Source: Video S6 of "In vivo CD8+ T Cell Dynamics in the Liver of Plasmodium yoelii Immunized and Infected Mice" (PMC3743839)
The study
The authors use intravital confocal microscopy of the exposed liver of anaesthetised mice to follow CD8+ T cells in naive mice, in mice immunized with attenuated malaria sporozoites, and after transfer of T cells from immunized donors into infected mice.

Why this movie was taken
It belongs to the transfer experiments, at a late stage of liver infection. A BALB/c mouse was infected with P. yoelii 17XNL sporozoites expressing GFP. At 42 h after infection it received about one million CD8+ T cells from the spleens of donors immunized with radiation-attenuated sporozoites (Py-RAS), and was imaged straight away. Green: the GFP parasite liver stage, inside a hepatocyte. Blue: T cells loaded with CellTrace Calcein Violet, in the sinusoids (the liver's small blood vessels). Red: hepatocyte mitochondria (MitoTracker Deep Red). Single panel made from Z-stacks over time; 15 frames, printed clock 0 to about 8 min 43 s, roughly 37 s apart if evenly spaced. Scale bar 20 µm. A colour bar labelled "Time" is at lower left.

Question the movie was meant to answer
How do the transferred T cells behave in the infected liver, including in relation to the parasite?

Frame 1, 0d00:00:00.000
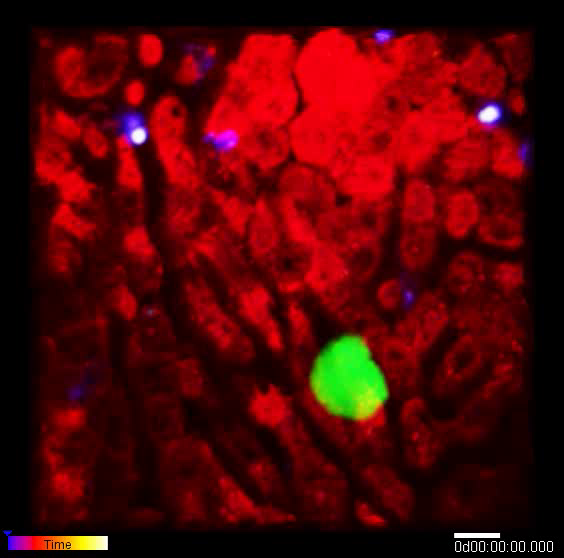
The infected liver holds a late-stage *P. yoelii* parasite as donor CD8+ T cells arrive through its blood. Hepatocytes, outlined by their MitoTracker-loaded mitochondria, form plates separated by dark sinusoids. From other work, sinusoids are narrow and slow-flowing, and their fenestrated endothelium lets T cells touch hepatocytes and sample peptide on MHC class I without leaving the vessel. An infected hepatocyte can present parasite antigen this way, and Py-RAS immunization primes CD8+ T cells that recognise it. Probably only a fraction of these bulk splenic CD8+ cells are parasite-specific. The experiment asks whether they crawl, arrest or drift past, and whether they gather at the parasite.

At this moment the GFP parasite is a compact mass about 35 µm across, larger than many neighbouring hepatocyte profiles, as expected at 42 h when it has grown and replicated its genome many times. Its smooth, bright outline gives no sign of breakdown. Several Calcein Violet-loaded T cells have already reached the liver, scattered singly in or beside sinusoids; retained dye suggests intact membranes. None touches the parasite: the nearest clear cell body lies about 100 µm from its edge. Closer in, about 27 µm away beside a small rounded hepatocyte profile, sits only a dim spot 4-5 µm across with a faint haze along the sinusoid. It is small for a whole lymphocyte and could be a cell's edge, a dye-bearing fragment or native fluorescence of a sinusoidal cell. One frame cannot tell crawling cells from arrested ones.

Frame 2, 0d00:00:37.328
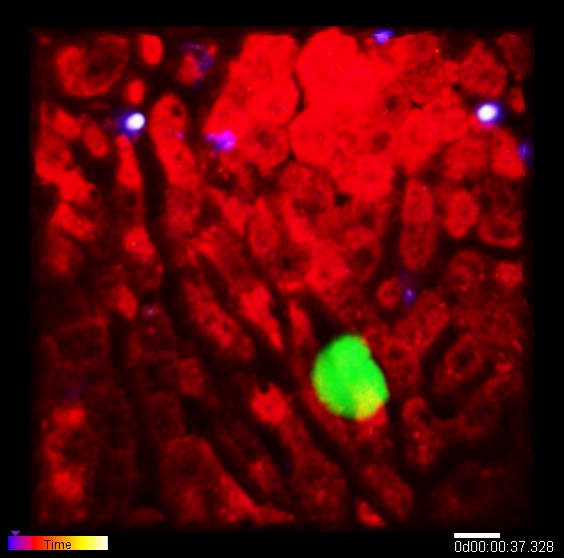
One donor CD8+ T cell is probably crawling along the sinusoid wall while the other clear ones hold their places. The bright body of this cell, in the sinusoid far from the parasite, advances about 6 µm in 37 s, or roughly 10 µm/min. Freely flowing blood would have carried it out of view, so it is likely gripping the endothelium through adhesion molecules and pulling itself along with actin. Its body now occupies the place where a dimmer Calcein Violet-positive region lay ahead of it, which fits a leading part followed by the cell body. The cell may also have moved while the first Z-stack was being taken, or a second, overlapping cell could look the same. It ends slightly farther from the parasite, so this step gives no sign of attraction.

The other clear T cells shift by about 1 µm or less; they may be arrested or only pausing. A dim, elongated Calcein Violet signal in another sinusoid, roughly 100 µm from the parasite, loses more than half its strength, so a weakly loaded or deep-lying cell is probably slipping out of the imaged depth. The dim spot about 27 µm from the parasite is unchanged. The GFP parasite remains intact and untouched.

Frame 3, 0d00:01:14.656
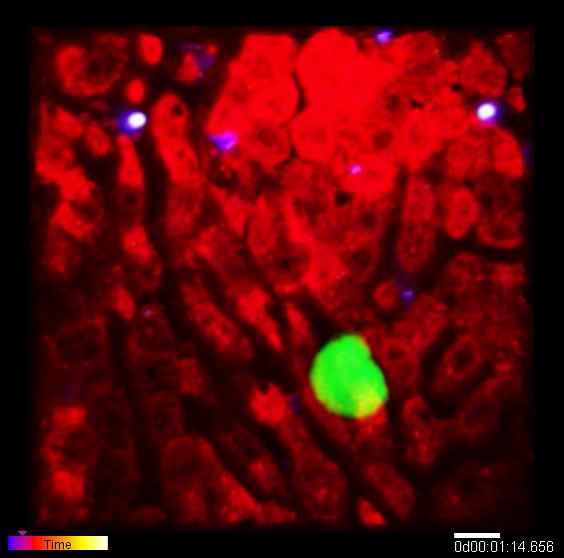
The donor CD8+ T cells now mostly hold their positions, so the earlier crawling step was not sustained. No clear T cell body moves more than about 1 µm in 37 s, and part of that shift matches a slight drift of the whole tissue. This fits stop-and-go behaviour, with integrin adhesion probably holding cells against the blood flow, but passive lodging in narrow sinusoids would look the same. One T cell at the tissue margin loses more than half its signal while its neighbours stay bright, so it is probably moving out of the imaged volume. The dim spot beside the small rounded hepatocyte profile keeps its place and brightness.

Two small signals are new. A compact spot about 5 µm long, smaller than a whole T cell, appears among strongly MitoTracker-loaded hepatocytes about 70 µm from the parasite. A fainter patch appears in the sinusoid roughly 10 µm from the parasite's edge. Either could be part of a T cell that blood flow has just delivered, or a dye-bearing fragment. Neither shows contact, and the GFP parasite remains intact.

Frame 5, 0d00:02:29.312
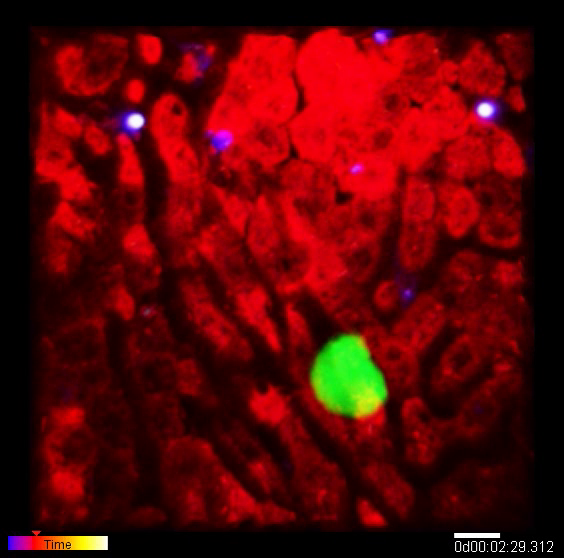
The donor CD8+ T cells mostly stay put for another 75 s, so most now look held in the sinusoids, well beyond the time blood flow would take to carry a free cell away. Their bodies shift by only about 1 µm, much of it with the tissue. Subtle rounding of a couple of cells could be reshaping or a small focus change. The exception is the T cell at the tissue margin, which has now almost vanished, probably by moving out of the imaged volume. The dim spot beside the small rounded hepatocyte profile again does not move or change strength, unlike a crawling cell.

The two new signals part ways. The faint patch near the parasite is gone within 37 s and does not return, as expected of a cell or fragment swept past in the blood, though it may have been noise. The compact spot among the strongly MitoTracker-loaded hepatocytes persists, so it is probably a lodged cell or fragment. No T cell contacts the GFP parasite, which remains intact.

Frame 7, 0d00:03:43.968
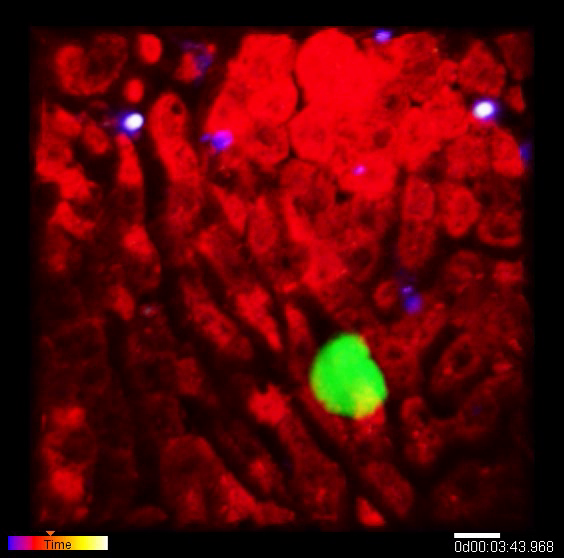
A donor CD8+ T cell, or the main body of one, comes into view in the sinusoid beside the small rounded hepatocyte profile. It is a rounded Calcein Violet body about 7 µm across, lymphocyte-sized, absent until the last 37 s and now about 6 µm from the small spot that has stayed there unchanged. Blood may have delivered a cell that stuck beside the spot, or a cell may have crawled in from another depth. The spot keeps its own place and brightness as the body appears, so it is probably a separate object. The new body's edge-to-parasite gap is still about 25 µm, so its position alone shows no homing.

At the tissue margin, T cell signal grows over both intervals in the very place where a cell faded earlier. The same cell has probably moved back into the imaged volume, though a newcomer taking its place is possible. One T cell far from the parasite shows a clearer small side projection again while its body stays put, perhaps probing the endothelium. The GFP parasite remains intact and untouched.

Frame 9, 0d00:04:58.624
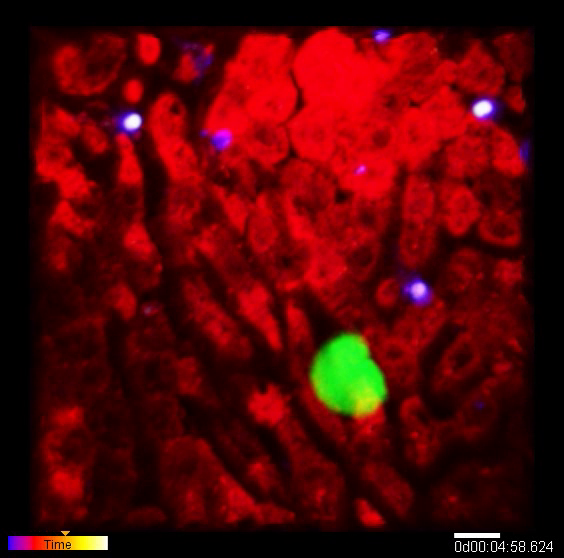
The donor CD8+ T cell site beside the small rounded hepatocyte profile changes quickly, then holds. Within 37 s, a compact, much brighter Calcein Violet body appears about 5 µm from where the dim body was centred, and it stays there for the next 37 s. Preloaded dye should not strengthen this quickly inside a cell, so either the dim cell crawled into the imaged depth or a better-loaded cell arrived in the blood and stuck. The small spot is now merged with the edge of the bright body, and the faint haze along the sinusoid persists, so cell and spot are probably neighbours rather than one cell with an uneven outline.

The bright body lies about 32 µm from the parasite's edge, slightly farther than the dim body did, so this change shows no approach to the infected hepatocyte.

Elsewhere, the T cells stay in place and the cell at the tissue margin remains. The side projection seen earlier becomes fainter while its cell body holds position, perhaps because the protrusion retracted. The GFP parasite stays intact and uncontacted.

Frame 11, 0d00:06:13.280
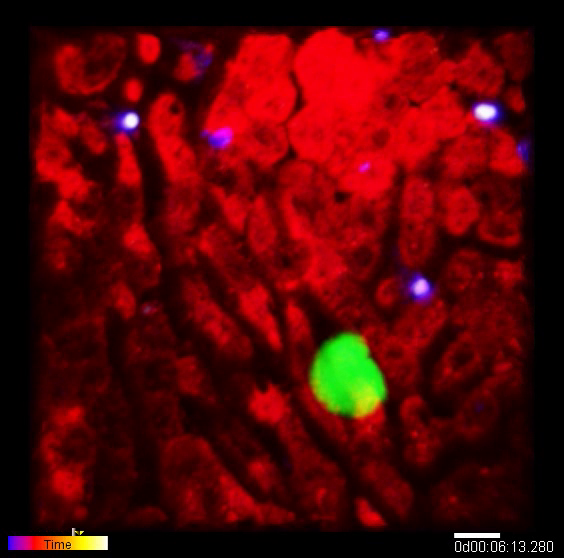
The donor CD8+ T cell beside the small rounded hepatocyte profile makes a slow repositioning rather than staying fully fixed. Its bright Calcein Violet body shifts about 1.5 µm over 75 s and becomes slightly oblong, while the neighbouring hepatocytes and parasite hold still. The small spot beside it cannot be separated from the cell's own glow, so nothing shows whether it has changed. The shift, well below crawling speed and slightly away from the parasite, shows no homing.

Elsewhere, the T cells remain at their posts but are not inert. One bright cell shifts by under 2 µm and lengthens in a new direction, and the cell with the side projection spreads slightly in place; both probably remodel actin while adhered, though slow passive deformation by blood flow is possible. The compact spot among the MitoTracker-rich hepatocytes moves about 2 µm, continuing a slow creep in one direction. The GFP parasite stays intact and uncontacted.

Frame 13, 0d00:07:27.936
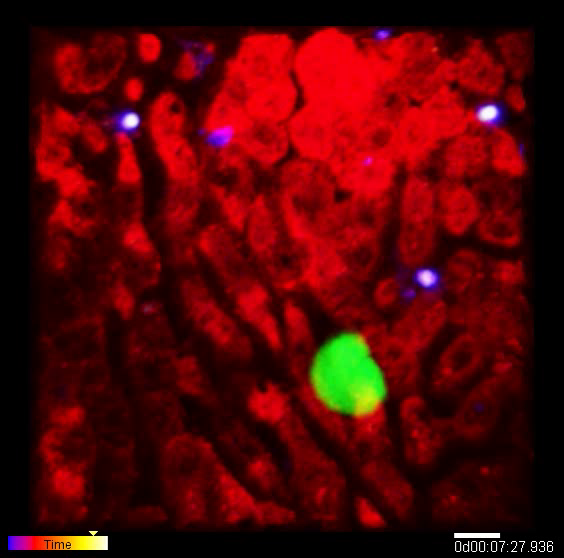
The donor CD8+ T cell beside the small rounded hepatocyte profile now leaves its post and crawls along the sinusoid. Its bright Calcein Violet body moves only about 1 µm in the first 37 s, then nearly 4 µm in the next, about 6 µm/min, while the hepatocytes around it hold still. This burst after minutes of near-arrest fits adhesions being released and remade under actin-driven crawling, although blood flow could have nudged a loosely held cell.

As the cell moves off, the small dye-positive spot is uncovered about 10 µm behind it, in the same place it held before the cell came. It is therefore unlikely to be the cell's tail, and more likely a fragment or part of another cell resting in the sinusoid.

The cell moves away from the parasite, to nearly 40 µm from its edge, again showing no homing. The compact spot among the MitoTracker-rich hepatocytes creeps another 2-3 µm, and the cell at the tissue margin dims, probably leaving the imaged volume. The GFP parasite stays intact and uncontacted.

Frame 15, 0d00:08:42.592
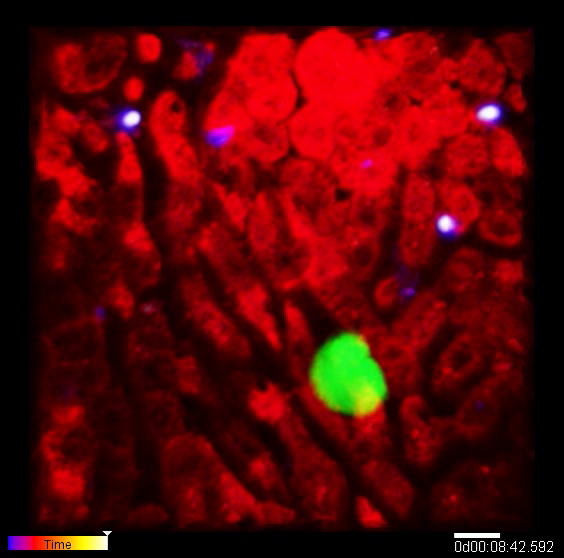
The donor CD8+ T cell beside the small rounded hepatocyte profile stays almost still for 37 s, then is gone, and within the next 37 s a bright body lies about 24 µm along the sinusoid. If this is one cell, it averaged nearly 40 µm/min, far above the earlier crawling. It may have let go and been pushed by blood before sticking again; in other work, CD8+ T cells in liver sinusoids crawl but can also make fast, long displacements by floating with the flow (PMC10556561). Just before the jump, a dim, two-lobed Calcein Violet signal about 15 µm long fills the path ahead while the bright body is still in place. It could be the cell caught moving during the Z-stack, a long leading extension, or a second cell that took over the new position while the first left.

The small dye-positive spot stays behind at its original place, so it is not an attached tail.

The bright body ends about 60 µm from the parasite's edge. The margin cell is gone, a small faint signal appears beside a distant sinusoid in the last interval, and the other clear T cells mostly hold. Over nearly nine minutes, no T cell visibly homes to or contacts the GFP parasite, which remains intact; this is too short to judge later killing.

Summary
Donor CD8+ T cells reach the infected liver through its blood and are held in sinusoids. From other work, fenestrated endothelium lets them sample antigen on hepatocytes there. In this movie most clear T cells are already in place at 0:00, about 100 µm or more from the parasite, and move little, probably held by adhesion, although passive lodging is possible.

One cell advances about 6 µm by 0:37, then stops. A cell at the tissue margin fades by 2:29, returns to the same place by 3:44 and is lost again by 8:05. A dim dye-loaded body appears at 3:44, about 25 µm from the parasite, and by 4:21 a much brighter body sits beside that position. It shifts and reshapes slowly, moves nearly 4 µm just before 7:28, and by 8:43 a similar body lies about 24 µm farther along the sinusoid, either the same cell caught again or another one. A small dim spot beside this site is there at 0:00 and still there at 8:43, so it is a separate object. The GFP parasite, about 35 µm across, keeps its size, outline and brightness throughout.

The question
The transferred T cells mostly arrest in the sinusoids, with small shape changes, brief crawling and at least one apparent fast relocation. None contacts or gathers around the parasite; the one cell that comes near stays 25-40 µm from its edge for about four and a half minutes and drifts away from it. The movie answers the question partly. The frames at 0:00, 0:37 and 1:15 show a step followed by arrest, those at 3:44, 6:13 and 8:43 show arrival, reshaping and departure, and all show an untouched parasite. Lack of clustering this early is not surprising: even with activated T cells, most *P. yoelii* liver stages had none nearby 6 h after transfer (PMC6764016), and liver CD8+ T cells average only 2-3 µm/min, mostly without detectable bias toward the parasite (PMC9580869). One parasite, a few cells of unknown specificity and under nine minutes immediately after transfer cannot exclude later homing or killing. In this study's naive-liver movie most resident CD8+ T cells also barely move, so arrest alone cannot be tied to immunization or infection.

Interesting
1. A dim spot, 4-5 µm across with a faint haze, beside the small rounded hepatocyte profile persists from 0:00 to 8:43, before, during and after the T cell's visit. It could be a dye-bearing fragment, perhaps engulfed by a Kupffer cell, or vitamin A autofluorescence from a stellate cell. I am fairly sure it is separate, but unsure what it is. Test: image mice without labelled T cells, and label Kupffer and stellate cells.

2. The relocation before 8:43 averages nearly 40 µm/min if one cell is involved, far above the earlier crawling. It could mean adhesion loss and flow-driven transport; low to moderate confidence, because at 8:05 dye already lies along the path while the bright body is still in place, so a second cell is possible. Test: image every 1–2 s with a plasma tracer to show flow direction, with or without LFA-1 blockade.

3. MitoTracker signal overlaps one edge of the parasite in all frames and continues beyond its outline. Host mitochondria may be squeezed against the vacuole, or the parasite's own mitochondrion may take up dye; low confidence, since projection overlap could look the same. Test: examine single optical sections with separately tagged host and parasite mitochondria.

